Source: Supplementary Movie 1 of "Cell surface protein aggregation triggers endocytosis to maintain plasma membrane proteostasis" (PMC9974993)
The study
The authors add antibodies against the cell-surface receptor HER2 to cultured human cells and study what happens to the antibody and its receptor. The main antibody, BS4, is biparatopic: it has four antigen binding sites that target two different sites on HER2.

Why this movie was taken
It is part of the basic live description of BS4 on SkBr3 cells, a human breast cancer line with a high level of surface HER2. No inhibitor is mentioned for this movie. The single grey channel is BS4 labelled with the far-red dye DyLight-650, so brightness reports the antibody, not the membrane or HER2 directly. The antibody was added at 3 µg/ml and imaging started immediately, at 37 °C, on an iSIM microscope (100× objective; deconvolved). Stacks covering 3.6 µm were taken every 10 s for 30 min; whether the movie shows one plane or a projection is not stated. One panel; printed clock in min:sec, 00:00 to 30:00. Scale bar 5 µm.

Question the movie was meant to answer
Where is the labelled antibody in the cell over the 30 min after it is added, and does its distribution change?

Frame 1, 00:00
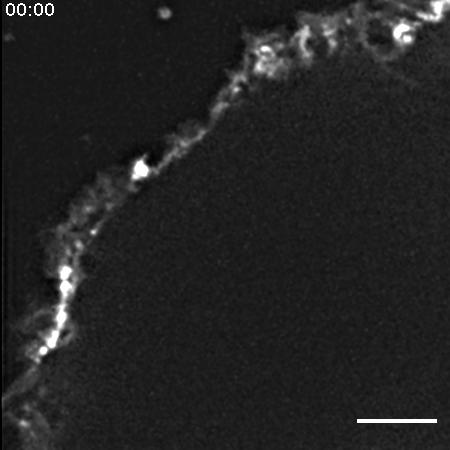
HER2 is a receptor tyrosine kinase with no known ligand of its own, and SkBr3 cells carry it in great excess. In other work on these cells, HER2 is enriched on ruffles and other protrusions and stays mostly at the surface, because it is internalised slowly and much of what enters is recycled. BS4 could change that: with four binding sites for two HER2 epitopes, one antibody can bridge several receptors, and neighbouring antibodies can link them into larger assemblies. The movie asks whether the bound antibody stays at the surface, gathers into clusters or enters the cell.

At the start, BS4 has already bound the cell margin, while the broad cell interior shows no labelled vesicles, so uptake is not yet evident. The margin is a lacy band of folds and loops up to a few micrometres wide, probably ruffles and short protrusions projecting from the cell body. Within it, very bright knots and a beaded stretch could be early receptor–antibody clusters, but tightly folded membrane or a contact with a neighbouring cell would also concentrate label. The unlabelled centre suggests that we are seeing a section through the cell's side, or that BS4 has barely labelled its upper and lower surfaces so far.

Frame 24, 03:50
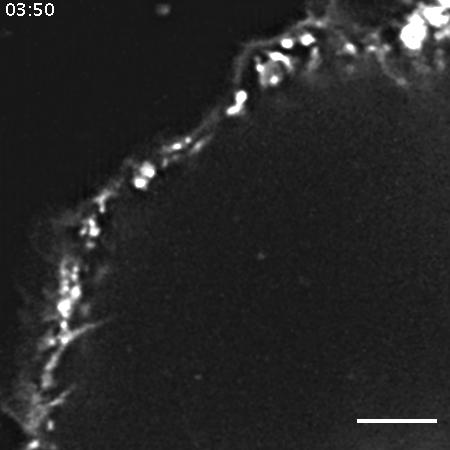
BS4 is being gathered from a diffuse membrane coat into discrete assemblies, and the cell's edge is reshaping at the same time. The beaded stretch first fills into an almost continuous bright bar by about 01:20, then breaks into short rods and spots over the next two minutes. Nearby folds lose much of their lacy label as new spots appear. This fits four-armed BS4 cross-linking mobile HER2 into clusters, with continued binding adding label, although collapsing ruffles could also concentrate it.

By 03:50, many spots sit just inside a fainter outer rim, most clearly beside the knot that has grown brightest. They could be newly internalised carriers, or clusters at ruffle bases still open to the medium. Thin labelled processes now reach up to about 3 µm inward; these could be tubular invaginations or protrusions folded over the cell. The deeper interior remains nearly unlabelled, so substantial inward transport is not yet evident.

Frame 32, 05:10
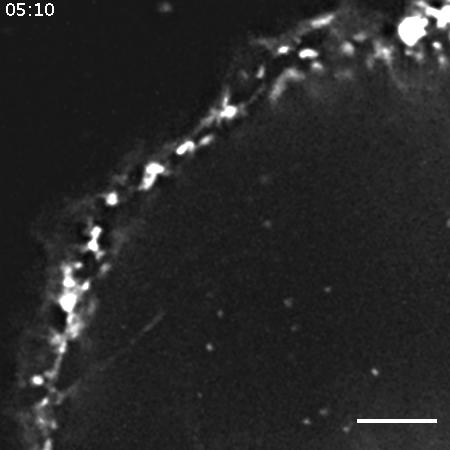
BS4-bearing structures now appear far from the cell margin, giving the first real hint of uptake. From about 04:30, small, dim, mobile puncta show up, and by 05:10 roughly ten lie scattered through the interior, some more than 10 µm from the margin. They could be early endosomes carrying BS4-bound HER2. Their scattered appearance makes transport from this margin alone unlikely; some may have formed at the upper or lower surface, or still be mobile surface clusters there.

Most antibody remains at the margin, where clustering continues: two parallel, finely beaded strands condense into short rods by about 05:00, and a neighbouring pair of spots merges into one elongated cluster. This fits progressive cross-linking, helped by membrane folding.

One inward process reaches about 8 µm by 04:20, then dims, while another disappears. Such speed and straightness favour a filopodium-like protrusion lying over or under the cell, or swinging into view, over an endocytic tubule.

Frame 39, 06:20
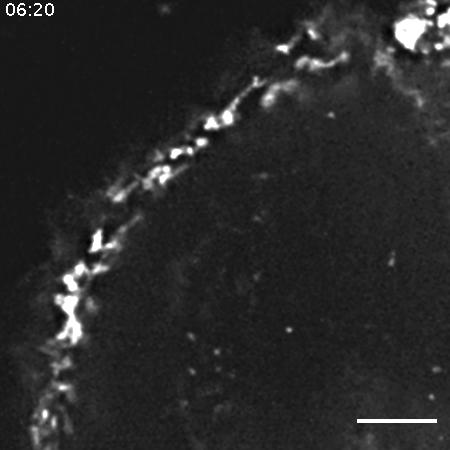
BS4–HER2 assemblies at the margin are being rearranged rather than simply compacting. A two-lobed cluster fuses into a rod by 05:20, then gains a side branch, and a faint process about 3 µm long extends from it by 06:20. A neighbouring compact cluster opens into a looped one, and near the brightest knot separate spots give way to a beaded strand. Clusters are therefore probably carried on folding ruffles and thin protrusions, with actin reshaping the membrane while cross-links hold the antibody together. Membrane folding probably contributes as much as cross-linking to where label concentrates, although neither membrane nor actin is labelled here.

The long inward process is largely gone by 05:20, again favouring a mobile protrusion over an endocytic tubule.

Interior puncta remain few and dim, shifting or disappearing between time points. They could be endosomes crossing the focal volume, but faint patches appearing among them by 06:00 may be labelled folds of the upper or lower surface. Most BS4 is still at the margin, with no clear build-up inside.

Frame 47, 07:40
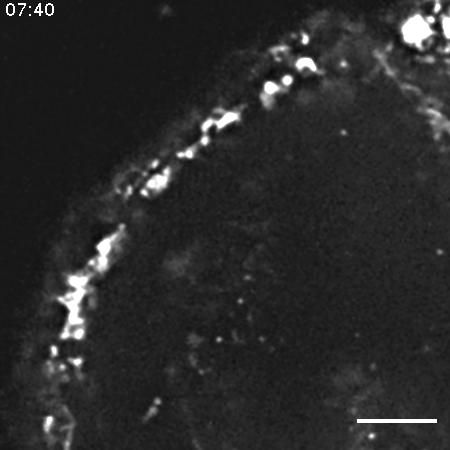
BS4-bearing assemblies at the margin are travelling inward as they compact. Along the flank away from the brightest knot, the main line of label now lies roughly 1 µm deeper than at 05:10, continuing a drift under way since the first minutes, and a faint rim is left outside it. A lamellipodium or ruffle sweeping back would carry cross-linked HER2 this way, but membrane and actin are unlabelled.

The faint 3 µm process beside the rod shortens and folds into a thicker cluster by about 07:00, and the looped cluster closes into a dense patch by 07:30. Farther down, separate spots join into a nearly continuous column by 07:10. Elsewhere, a strand shortens into a curved cluster, and an elongated patch resolves into two round spots. Nothing here shows that these have been internalised.

Inside, puncta still come and go. A brighter, paired structure appears about 5 µm from the margin by 07:30 and persists to 07:40; it could be an endosome or a surface fold. A diffuse patch present since about 07:00 is more likely upper or lower membrane. Interior build-up remains slight.

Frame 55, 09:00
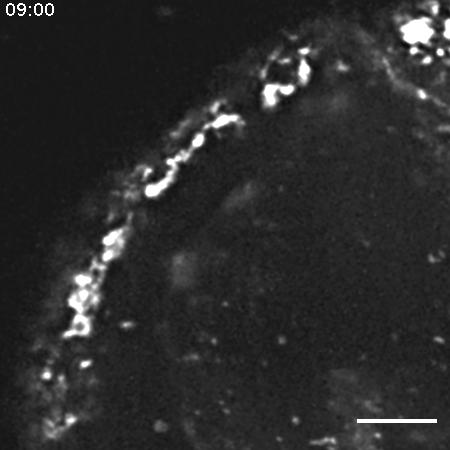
BS4-bearing membrane at the margin is being linked lengthwise and opened into loops, so the net condensation I described at 07:40 was only one phase of ongoing remodelling. The dense patch stretches into a tapered rod whose tail reaches its neighbours, forming a nearly continuous chain by 09:00. Nearer the brightest knot, an arch and two spots become part of a ring about 3 µm across by 08:30, and the lower column opens into loops about 1 µm wide. Cross-linked HER2 is probably riding on actin-driven folds. The ring could be a cup-shaped ruffle, but its closure or uptake is not visible.

A short rod appears beside the lower column at 08:50 and lies separately, farther inward, by 09:00. It could be a departing carrier or a protrusion tip. The paired interior structure disperses by 08:20, while puncta become slightly more numerous deeper inside. Two broad, blurred patches more likely mark upper or lower membrane. Most BS4 remains at the margin.

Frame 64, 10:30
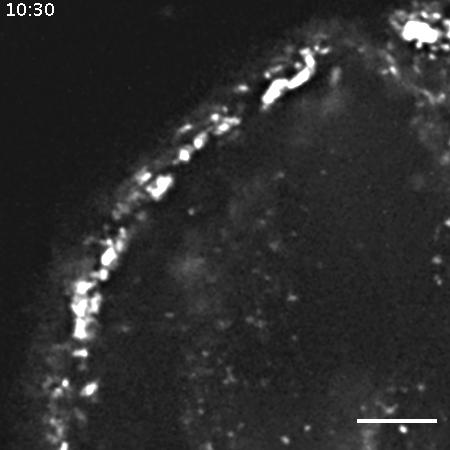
BS4-bearing membrane at the margin returns to compact assemblies, while a first bright candidate carrier separates inside it. The ring narrows from about 09:20. Its outer arc breaks into small spots as its inner side thickens, leaving one continuous rod about 4–5 µm long by 10:30. This looks like a fold flattening sideways; a closing cup should have left a rounded compartment inside the cell.

The neighbouring chain thins at 09:20, breaks by 09:40 and becomes separate clusters by 10:00. Cross-linked HER2 probably pulls together as the membrane bridges between patches stretch or retract. The lower column's loops also largely fill in.

A spot just inside the ring brightens at 09:20 and splits in two by 09:40. One part stays; the other lies about 1 µm deeper at 09:50 and then dims, as a carrier leaving an endosome or a surface patch might. Deep, dim puncta multiply to 20 or more by 10:30, and a diffuse haze rises across the interior. The haze could be labelled upper or lower membrane or unresolved vesicles. Early uptake is more likely, but most BS4 remains at the margin.

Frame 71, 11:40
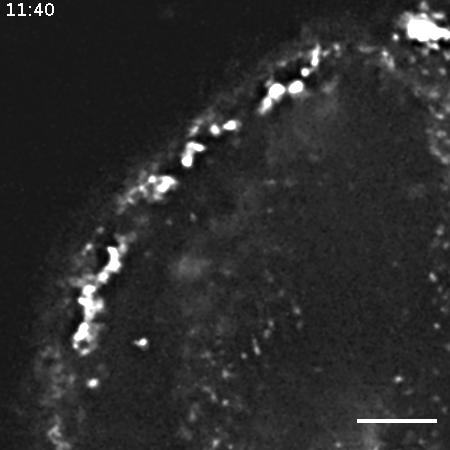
BS4-bearing membrane at the margin is being divided into compact, rounded units, so the continuous rod of 10:30 was a temporary state. It holds until about 10:50, changes shape by 11:00, and shortens and pinches; by 11:40 it is a row of round spots plus a thin outer piece. Cross-linked HER2 probably stays gathered while the fold carrying it collapses or breaks up. These spots could be vesicles forming, but patches still open to the medium would look the same.

In the neighbouring chain, a thin arch opens by 11:30 and has mostly faded by 11:40, leaving separate clusters, so ruffling continues around the assemblies.

A body about 3 µm inside the lower column, dim for most of this interval but briefly bright at 10:50, brightens again by 11:20. A bright spot lies about 1 µm away at 11:30, partly inward and partly along the margin, and is still there at 11:40. It is a strong candidate for a BS4 carrier, and the flicker suggests that it moves through focus. Deeper puncta remain dim and similar in number, some loosely lined up, perhaps along cytoskeletal tracks. Most BS4 is still marginal.

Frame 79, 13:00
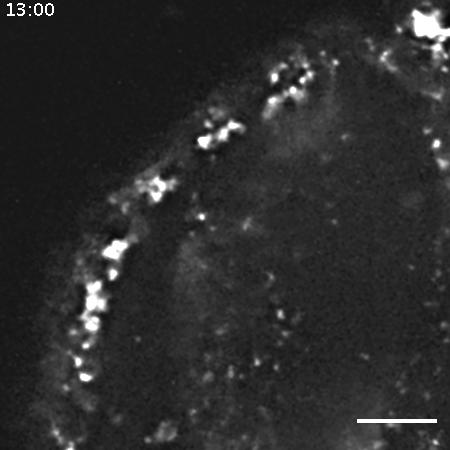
BS4 continues to cluster at the margin, and one more candidate carrier appears to leave it. A compact spot is present by 12:30 about 1 µm inside a marginal assembly, lies roughly 1.5 µm deeper only 10 s later, and then nearly holds still until 13:00. A hop of about 0.15 µm/s followed by a pause fits an endosome carried along the cytoskeleton and then tethered, although its detachment was not seen. The earlier bright candidate is gone by 11:50, so it probably left the focal volume; its apparent halt was only brief.

Two marginal clusters join by 12:10 into one beaded assembly about 3 µm long. Meanwhile, the neighbouring round spots open into a ring of smaller spots by 13:00. That makes them more likely patches on a folding, connected membrane than vesicles that had already pinched off.

Deeper puncta have not multiplied further, but several are now brighter, which could reflect carriers fusing or simply a change in focus. A hollow, patchy structure about 1 µm wide, present since 12:10, could be an endosome or a surface fold. Most BS4 remains marginal.

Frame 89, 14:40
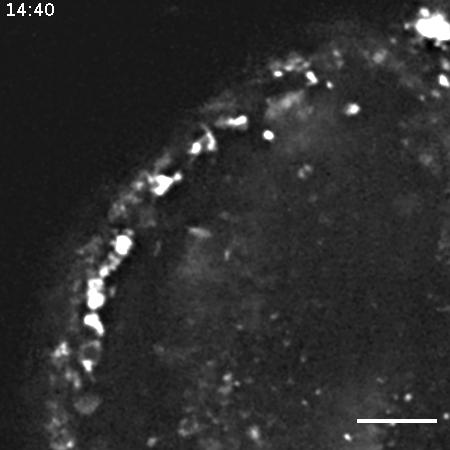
BS4 is now turning up in compact, bright bodies inside the margin, which strengthens the case for uptake. Two round spots appear between 14:20 and 14:40, one about 1.5 µm and the other about 3 µm inside the nearest marginal assembly, and nearly as bright as one. Meanwhile, a hooked cluster closes into a crisp ring just over 1 µm across at 14:30 and reopens into a fork by 14:40, so a round outline here can be a passing shape of a fold or cup. A neighbouring spot lengthens into a rod. The nearer spot could be a BS4–HER2 carrier released during these rearrangements, but its departure was not seen, and a surface cluster moving into focus is possible. A dimmer pair, present deeper since 14:10, persists.

The candidate of 12:50 does not stay put: by 13:30 it lies almost 1 µm back toward the margin, then dims and blurs, so its traffic was not simply inward.

At the margin, the ring's inner beads lose definition by 13:50 and leave a diffuse patch, perhaps membrane tilting out of focus or clusters dispersing. Lower down, a spot stretches into a beaded bridge joining two assemblies. Most BS4 is still marginal.

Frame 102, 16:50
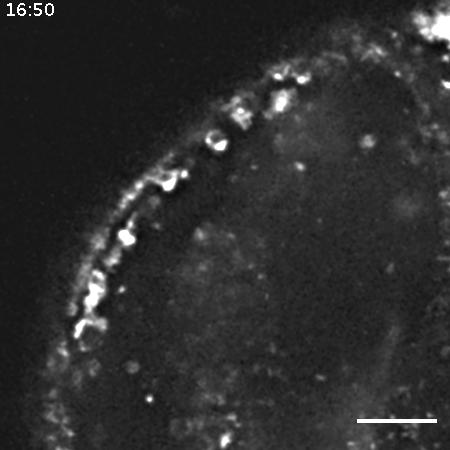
BS4-bearing membrane at the margin is separating into two layers: an outer rim that draws out into a nearly continuous beaded strand by 16:10, and bulkier assemblies about 1–1.5 µm inside it. Along the flank, the assemblies have stopped travelling inward. If the rim is the plasma membrane, some inner assemblies may now be internal. Yet at least one still joins the rim, so deep, open ruffle folds remain possible.

The fork of 14:40 closes into a ring again by about 15:30, stretches, and is round, isolated and about 1.3 µm across by 16:30. It could be a macropinosome-like compartment or a cup cut in section; its sealing is not visible. Lower down, another loop opens by 16:50, while the diffuse patch near the brightest knot condenses into a compact cluster.

One bright spot of 14:40 apparently moves nearly 2 µm inward by 15:00, pauses until 15:40, then dims, which fits intermittent endosome transport. Its partner instead swings back to touch the rod's tail at 15:00–15:10, lies apart again at 15:20 and fades, so it may still be tied to the margin. A new spot sits just inside the lower column from 16:30. Most BS4 remains near the margin.

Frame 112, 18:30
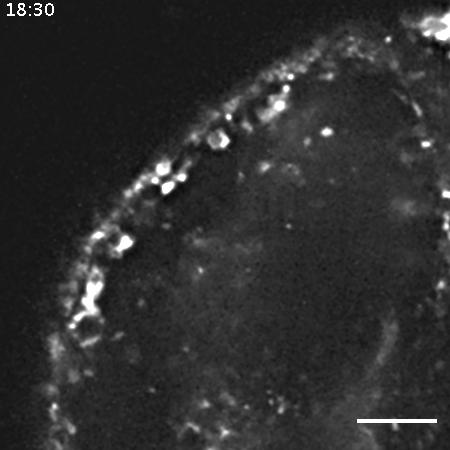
BS4-bearing loops are persisting at the margin instead of moving inward, which favours cup-like folds that remain part of the surface. The ring beside the upper assemblies stays in place for 100 s, thickens on one side, looks elongated and partly open at 18:10, then is round again by 18:30. A sealed macropinosome is therefore less likely, though a deforming or tilting compartment could look similar. The lower loop, nearly 2 µm wide, also holds, and between them a compact cluster opens into a loop that meets the outer rim. A neighbouring assembly resolves into round spots, probably cross-linked HER2 patches on folding membrane.

The spot beside the lower column shifts about 0.8 µm inward by 17:40, pauses until 18:10, then dims or leaves focus, again resembling intermittent endosome transport. Higher up, a deep spot appears to move toward the margin by 17:20, so carrier traffic may not be solely inward, though its identity between time points is uncertain. Bright interior spots come and go; most BS4 remains marginal.

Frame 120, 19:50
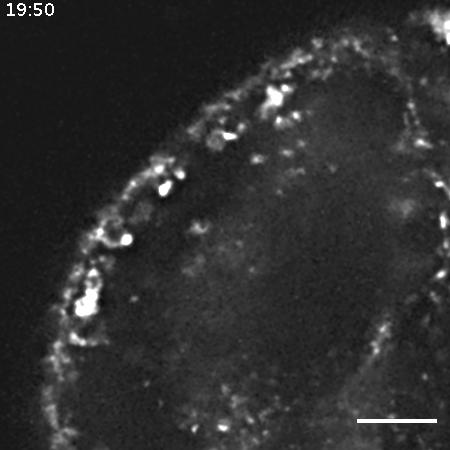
The upper ring now looks more like a rounded BS4-bearing compartment. It stays about 1.3 µm across, stands clear of the rim at 19:10, and alternates between a dim filled disc (19:00, 19:50) and a crisp ring (19:10, 19:40), as expected if a sphere shifts through focus. I therefore leaned too far against a macropinosome-like compartment at 18:30, since staying at the margin does not exclude one. A bulbous fold could look similar, and sealing is still not visible. Bright patches change position around its edge, probably cross-linked HER2 clusters on its membrane or neighbours touching it.

The large lower loop instead collapses by about 19:00, leaving a dense cluster above and a curved strip below, as a surface fold would. Between them, a loop joined to the rim opens by 19:40.

By 19:50, two spots lie about 1.5 µm inside the uppermost assembly. Another pair beside the lower column fades after 19:20. Candidate carriers thus keep appearing, but most BS4 remains marginal.

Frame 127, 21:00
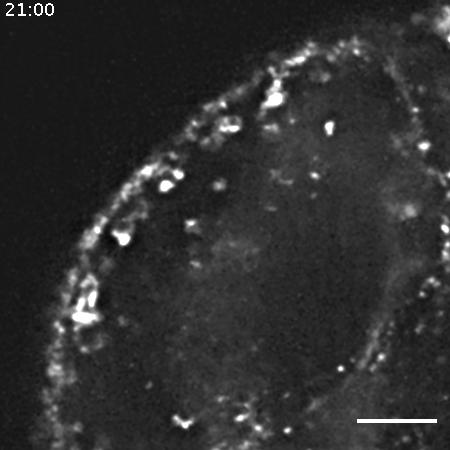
BS4-bearing compartments at the margin are becoming more distinct from the surface rim. The loop that joined the rim at 19:50 rounds up by 20:00 and stands clear of it by 20:20, about 1.2 µm across. Its bright cap persists, probably a cross-linked HER2 patch riding on its membrane. This is what a closing macropinosome-like cup would do, but a fold connected out of focus could match it. The upper ring stays crisp until 20:40, then flattens and breaks up, so its identity as a sphere is weaker. Below the dense cluster, the strip curves into a ring again, so the collapse I described at 19:50 was not final.

A bright interior spot at 21:00 probably moved almost 2 µm inward within 10 s, suggesting motor-driven transport. Beside the lower column, another pauses from 20:10 to 20:40, then apparently shifts along the margin. Deep puncta do not clearly increase over this interval.

On the cell's far side, a diffuse band has lengthened and gained beads, probably marking a contact with a neighbour that BS4 is slow to reach or that is only now in focus. Most BS4 remains peripheral.

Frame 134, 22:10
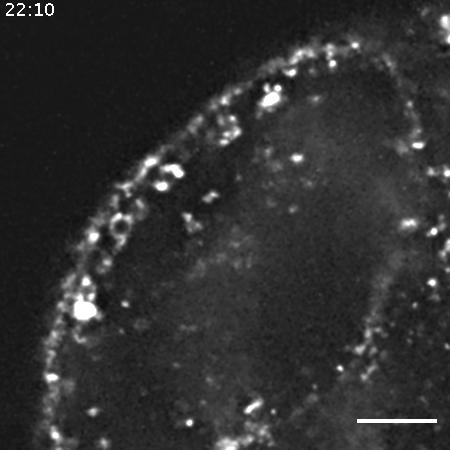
BS4-bearing compartments at the margin keep remodelling. The capped loop first widens to nearly 2 µm at 21:20. A smaller, crisp ring about 1.4 µm across then takes its place above the cap by 21:50, and by 22:10 the cap's label is spread around it. Cross-linked HER2 may be redistributing within a rounded membrane, or a tilting fold may be coming into section. The upper structure instead opens by 21:40 into a cup facing the rim and apparently touching it, then breaks into spots. This favours a surface fold there, against my macropinosome-like reading at 19:50. In the lower column, rods compact into one dense patch.

Inside, a bright spot probably moves about 2 µm deeper between 21:20 and 21:40, then almost stops until 22:10, again resembling stop-and-go endosome transport. Two bodies nearer the margin persist throughout, changing shape but shifting less than 1 µm, as tethered endosomes might. Most BS4 remains marginal.

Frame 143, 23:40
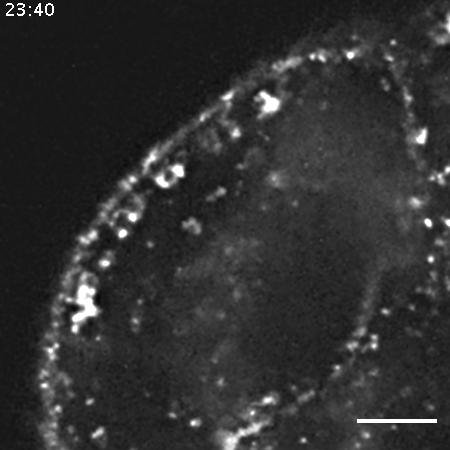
BS4 is now outlining rounded compartments inside the rim at several depths, which strengthens the case for uptake. One of the two persistent bodies, about 4–5 µm inside the cell, resolves by 23:00 into a dim ring about 1 µm across and stays in place to 23:40, becoming patchy. This fits antibody on a tethered, enlarged endosome or macropinosome, though a surface fold above or below remains possible.

The upper structure that broke into spots by 22:10 re-forms a crisp ring about 1.5 µm across at 22:30, standing clear of the rim. A strand reaches from it toward the rim at 22:50, it dims from 23:10, and only a bright patch is left by 23:40. A collapsing compartment or a fold tilting through focus could do this. The neighbouring crisp ring persists until about 23:20 while patches shift around its edge, then becomes beaded.

Along the flank, the rim now lies almost 2 µm outside the assemblies, the gap having widened because the rim moved outward. The dense lower patch unfolds into a branched chain about 3 µm long by 23:00. A nearby spot shifts about 1.2 µm inward by 22:20, then largely pauses and dims. Far-side beads join into a line.

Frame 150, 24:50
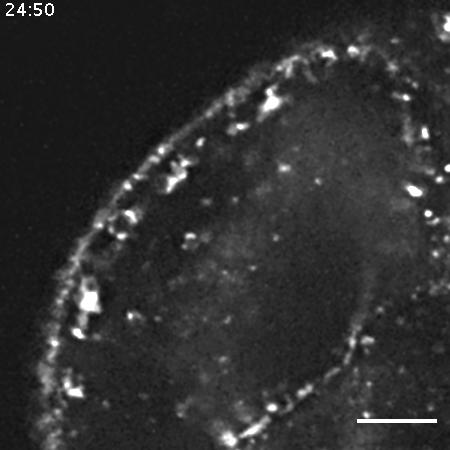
BS4-bearing compartments inside the margin are lasting longer, and label on their membranes is gathering into caps. The deeper ring of 23:40 stays recognisable, gains a bright patch on one side by 24:00, and lies about 1 µm away by 24:50, having moved mostly along the margin rather than inward. A slow-moving endosome or macropinosome carrying cross-linked HER2 fits well, though a surface fold is not excluded.

Nearer the rim, the beaded ring reforms by 24:00 and then persists, with bright patches on opposite sides. Its beading at 23:40 was therefore not breakup; probably the patches shifted on a continuous membrane. The neighbouring ring instead condenses by 24:20 and stretches into an irregular rod by 24:50, more like a fold or tubule. The branched chain compacts again, keeping a small hollow part on one side and a tail with a spot on the other.

The outer rim is thin and clearly separated from these assemblies. On the far side, the beads and line now form a nearly continuous border about 10 µm long, probably a cell–cell contact. Deep puncta do not increase, and most BS4 remains peripheral.

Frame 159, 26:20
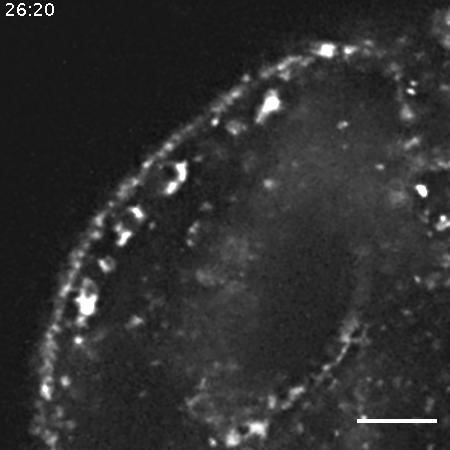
BS4-bearing bodies just inside the rim now behave more like lasting rounded compartments than passing folds. The irregular rod of 24:50 opens by 25:50 into a ring almost 2 µm across, with most label on its inner side, so I leaned too far toward a fold or tubule there. The neighbouring ring keeps patches on opposite sides, and below it a dim disc, present by 25:20, becomes a bright-capped ring about 1 µm across. All are separated from the rim by a dark gap. Macropinosomes or enlarged endosomes carrying clustered HER2 fit well, though connections out of focus cannot be excluded.

A cluster near the lower margin probably moves about 2 µm inward and along the margin by 25:40, then blurs and fades, as a carrier or mobile fold leaving focus might. The dense patch's tail breaks up, leaving a separate spot.

The deeper ring stays put while its cap dims into a beaded arc. Deep puncta do not build up, and most BS4 remains near the margin.

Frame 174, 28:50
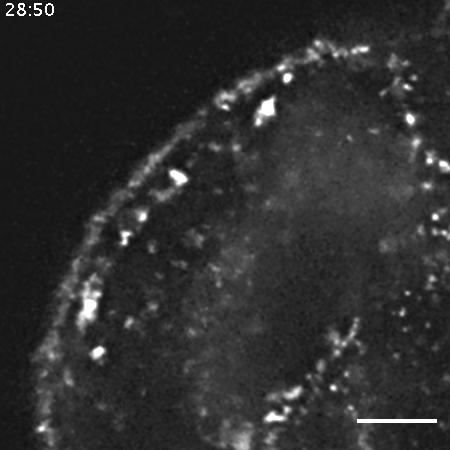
BS4-bearing compartments are not uniformly stable, so my 26:20 picture of lasting, rounded bodies was too general. The nearly 2 µm ring condenses into a compact spot by 27:10, then by 28:20 shows a curved strip beside it. A collapsing macropinosome or a folding surface cup would both do this, with cross-linked HER2 held together in the bright patch. In macrophages, even fully spherical cups can fall back into the surface if sealing is blocked (PMC8355319), so a round outline alone does not show sealing. The neighbour's opposed patches persist, but the deeper ring fades to a faint patch by 28:50. Near the upper rim, one bright body holds its place throughout while rounding and regaining a tail, as a tethered compartment or anchored fold might.

The thin far-side strand, probably a cell contact, breaks into rods and spots by 28:50, consistent with continued clustering. A loose row of puncta at 27:40 and 28:00 lies beyond it, so those puncta probably belong to the neighbouring cell. Within this cell, deep puncta are now more numerous than at 26:20, although focus could contribute. Most BS4 remains peripheral.

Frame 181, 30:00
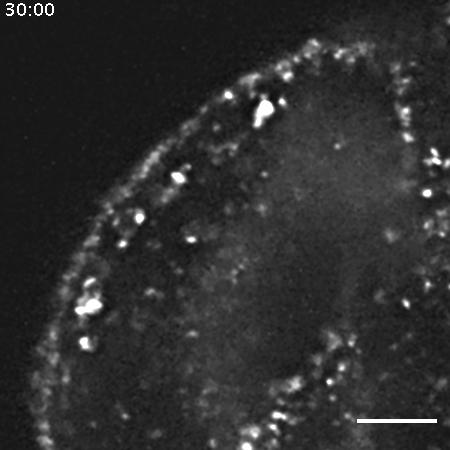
BS4 ends the half hour mostly peripheral but strongly clustered, with a growing minority in candidate internal compartments. The deeper ring's label was not lost at 28:50: the faint patch becomes an arc by 29:10, and a compact bright spot stands there by 30:00. Cross-linked HER2 probably gathers on a shrinking or tubulating endosome, though tilt through focus could contribute.

Nearer the rim, the ring with opposed patches holds its place, its dim outline still linking them, as a tethered, rounded compartment would. Beside the neighbouring bright spot, the curved strip shortens. The dense lower patch opens a small loop by 29:50, so that membrane is still folding. The spot below it blurs, then a sharp one appears about 1 µm closer to the rim.

The far-side branched strand becomes separate spots, consistent with continued clustering. Deep puncta hold at their 28:50 number; roughly 70% of the label in the sector facing the free margin still lies in the peripheral band, against about 90% at the start. Sealing and endosome identity are unproven without a membrane or endosome marker.

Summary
HER2 is a mobile receptor, abundant on SkBr3 cells, and four-armed BS4 can bridge several copies. At 00:00, BS4 coats a lacy, probably ruffled margin, and the cell interior is dark. By 03:50 the coat has gathered into discrete assemblies. Until about 13:00–15:00 these fuse, open and split while the line of label along the flank travels 2–3 µm inward, as if swept back by retracting lamellipodium, and then stops. By 16:50 an outer rim has separated from the bulkier assemblies inside it, and the gap later widens to almost 2 µm. Rings 1–2 µm across appear there; some reopen or collapse like surface folds, while others persist for minutes like macropinosomes or enlarged endosomes. Dim interior puncta appear from 04:30, reach 20 or more by 10:30, and in a fixed deep region more than double again by 28:50. From about 09:40, brighter spots hop 1–2 µm and pause like endosomes, mostly but not always inward. A diffuse interior haze rises until about 14:40, then levels off. At 30:00 most BS4 is still peripheral.

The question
The distribution of BS4 clearly changes, but the movie only partly answers where the antibody is. It starts as a lacy marginal coat (00:00), becomes large clusters that move inward (09:00), and then divides between a rim and separate bodies inside it (16:50, 22:10, 30:00). In the sector facing the free margin, the peripheral share of label falls from about 90% to about 70%, and compact interior bodies rise from almost none to a clear minority. Limited uptake is therefore likely: puncta lie more than 10 µm from the margin, candidate carriers hop, and rounded compartments stand clear of the rim. It is not proven, because the haze and some puncta could be upper or lower surface, and no membrane or endosome marker is present. In companion movies of the study, BS4 also gathers behind a membrane-marked lamellipodium, and the lectin WGA also collects in bright marginal bodies. Clustering at the margin is thus not unique to biparatopic binding.

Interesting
1. The broad, lacy margin (00:00) becomes a thin rim (22:10, 30:00). HER2-rich ruffles may be lost, or label may simply be swept out of them. The second is more likely: in a companion movie with a membrane marker, the cell edge keeps moving throughout 30 min with BS4. Focus may also shift. Test: image a membrane dye and actin in this plane with BS4, a monovalent fragment or no antibody.

2. Hollow compartments carry uneven, shifting bright caps, and some open and close: one ring closes at 14:30, forks at 14:40 and is round again by 16:30. HER2 clusters may persist as patches on macropinosome-like membrane. Moderate confidence in rounded membrane, low in sealing, since unsealed spherical cups can fall back into the surface (PMC8355319). Test: add fluid-phase dextran, strip surface antibody with acid, and inhibit macropinocytosis.

3. The cell's far side, dark at 00:00, shows a diffuse band by 16:50, a nearly continuous border by 24:50 and separate spots by 30:00. BS4 may enter a cell–cell contact slowly and then cluster there. Low confidence in timing, because a focal shift could also reveal it. Test: follow whole-cell volumes with a constant membrane marker and pulse-labelled antibody.

